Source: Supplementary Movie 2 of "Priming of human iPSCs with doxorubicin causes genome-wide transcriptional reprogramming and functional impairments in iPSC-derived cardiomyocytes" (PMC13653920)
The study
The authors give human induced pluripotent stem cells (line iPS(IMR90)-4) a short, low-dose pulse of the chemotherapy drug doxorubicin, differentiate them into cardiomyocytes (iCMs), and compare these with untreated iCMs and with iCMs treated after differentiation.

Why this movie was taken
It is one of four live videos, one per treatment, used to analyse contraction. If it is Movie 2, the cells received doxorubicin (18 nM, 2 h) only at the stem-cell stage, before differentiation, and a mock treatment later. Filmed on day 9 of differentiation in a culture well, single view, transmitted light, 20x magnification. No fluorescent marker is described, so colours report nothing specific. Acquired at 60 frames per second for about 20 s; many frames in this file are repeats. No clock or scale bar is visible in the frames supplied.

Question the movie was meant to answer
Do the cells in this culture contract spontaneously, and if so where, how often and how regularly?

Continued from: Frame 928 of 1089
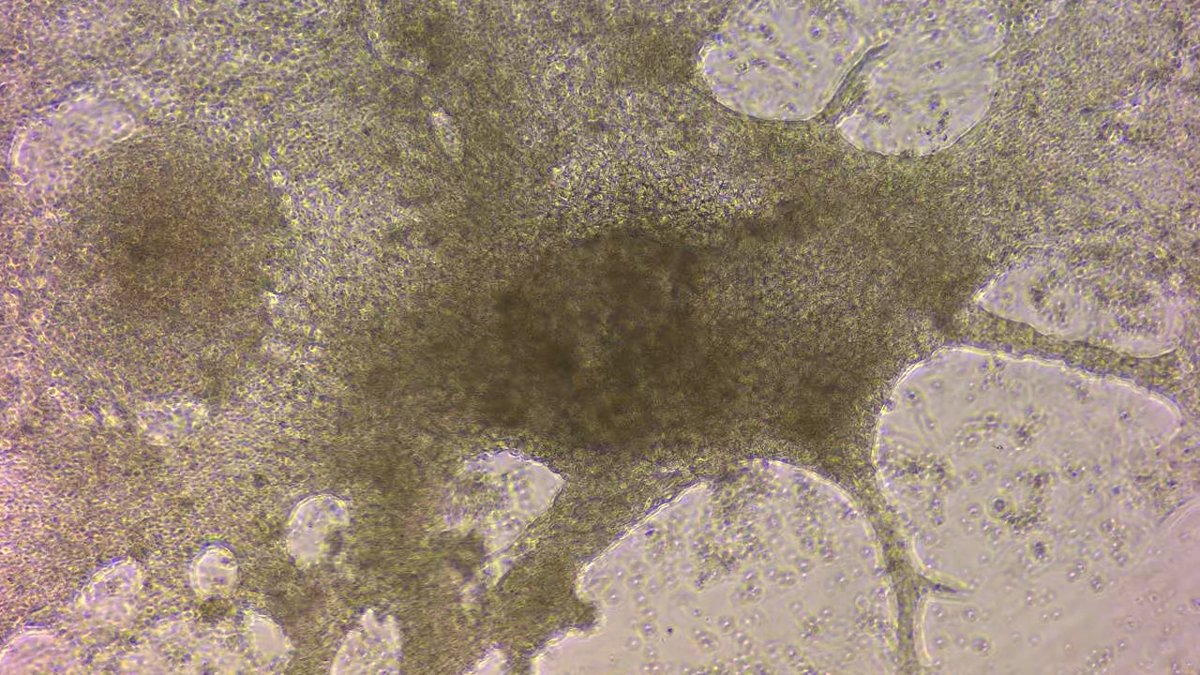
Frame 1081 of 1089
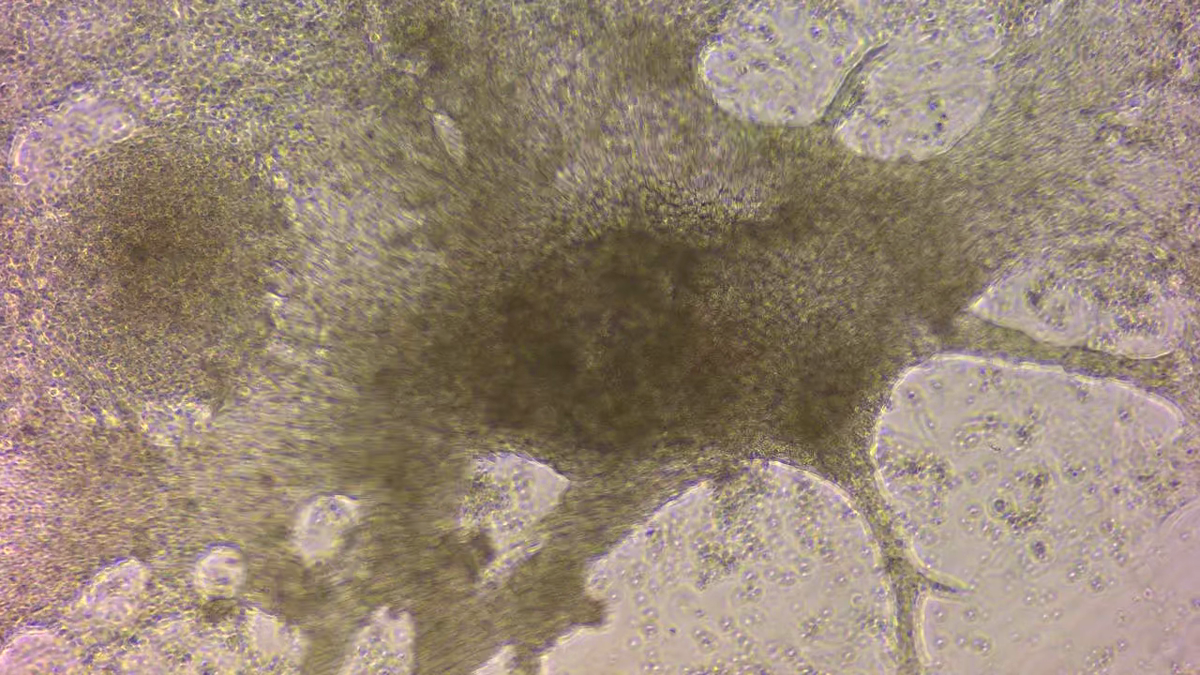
The cardiomyocytes return to their faster pace and complete another two-phase beat. Beats begin near frames 961, 1013 and 1061, intervals of about 0.9, 0.87 and 0.8 s at the acquisition rate, so the two long pauses were temporary. Rest before the latest beat is under 0.2 s.

The sheet rests at frame 1049. The strips barely stir at 1055, and by 1062 they and the near flank are dragged outward while the far side is comparatively sharp. By 1070 the far side has been drawn toward the mass, and by 1075 the strips have swung past rest. At 1081 they still lie toward the mass while the far gap borders and upper gaps are also drawn toward it. This convergence suggests late calcium-driven shortening around the mass or its borders, although its dark centre shows too little grain to separate active shortening from dragging. Activation still appears to begin in or beyond the strips.

The second mound moves only slightly, in step with its neighbours, as passively tugged tissue would, with no visible tearing.

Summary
The cardiomyocytes in this day-9 sheet beat spontaneously throughout, 19 times in 18 s at the acquisition rate. Pacemaker depolarisation and calcium release probably start each beat, and gap junctions probably spread it. The sheet recovers fully between beats, with stretched sheet and cords likely supplying recoil.

The order of the beat reverses once. In the first four beats, to about frame 267 (4.5 s), the far side leads: mass, flank and strips are first pulled toward it, then the strips are pulled outward. From about frame 313 (5.2 s) the strips stir first and go outward, and the far side follows and hauls them back, as at frame 1081. Beats also come faster after the switch, so the leading pacemaker site probably changed.

The second mound moves less than a sixth as far as the strips, in step with them. Resting shape at frame 748 matches frame 1, without visible tearing.

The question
Yes: this culture contracts spontaneously. The movie answers that clearly, and where, how often and how regularly in part. Displacement at frames 28, 52 and 1081 against rest at 1 and 238 shows beating across the mass, flank, strips and far side. Some of that tissue may be dragged passively.

The mean interval is 0.96 s, about 63 beats per minute. The first four intervals average 1.2 s; the next nine average 0.86 s; two of about 1.1 s follow, near frames 777-907; the last three average 0.86 s. Rhythm is thus sustained, with steady stretches separated by changes of pace. Repeated images limit timing to about 0.13 s.

The file presumed to be the untreated culture (Movie 1) beats about every 0.75 s, and those presumed to be Movies 3 and 4 about every 0.9 and 0.8 s. With one field per treatment and numbers inferred from file order, this cannot show a doxorubicin effect.

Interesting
Activation order reverses between about frames 267 and 313 as the rate rises. A faster pacemaker near or beyond the strips may have taken over from one at the far side; a change in conduction path is an alternative. Pacemaker sites also relocate between beats in other stem-cell cardiomyocyte cultures [PMC8920264]. I am confident of the mechanical reversal and less so of its cause, because contraction can start at several places while excitation spreads from one [PMC7511828]. Voltage or calcium imaging, with local pacing, would map the origin.

The two slow beats near frames 841 and 907 keep the strips-first order, so slow beating alone does not restore the early pattern. This favours a change of site or route over a simple effect of rate, with moderate confidence. The strips' outward excursion is not larger in the slow early beats; its direction differs, so it gives no sign that longer filling of calcium stores strengthened them. Pacing one site at both rates while recording calcium and traction force would separate rate from route.

The second mound barely moves beside beating tissue. It may contain non-cardiomyocytes, lack coupling or be firmly anchored. I am confident that it moves little, not of the cause. Staining for cardiac troponin T and connexin 43, plus calcium imaging, would distinguish these.

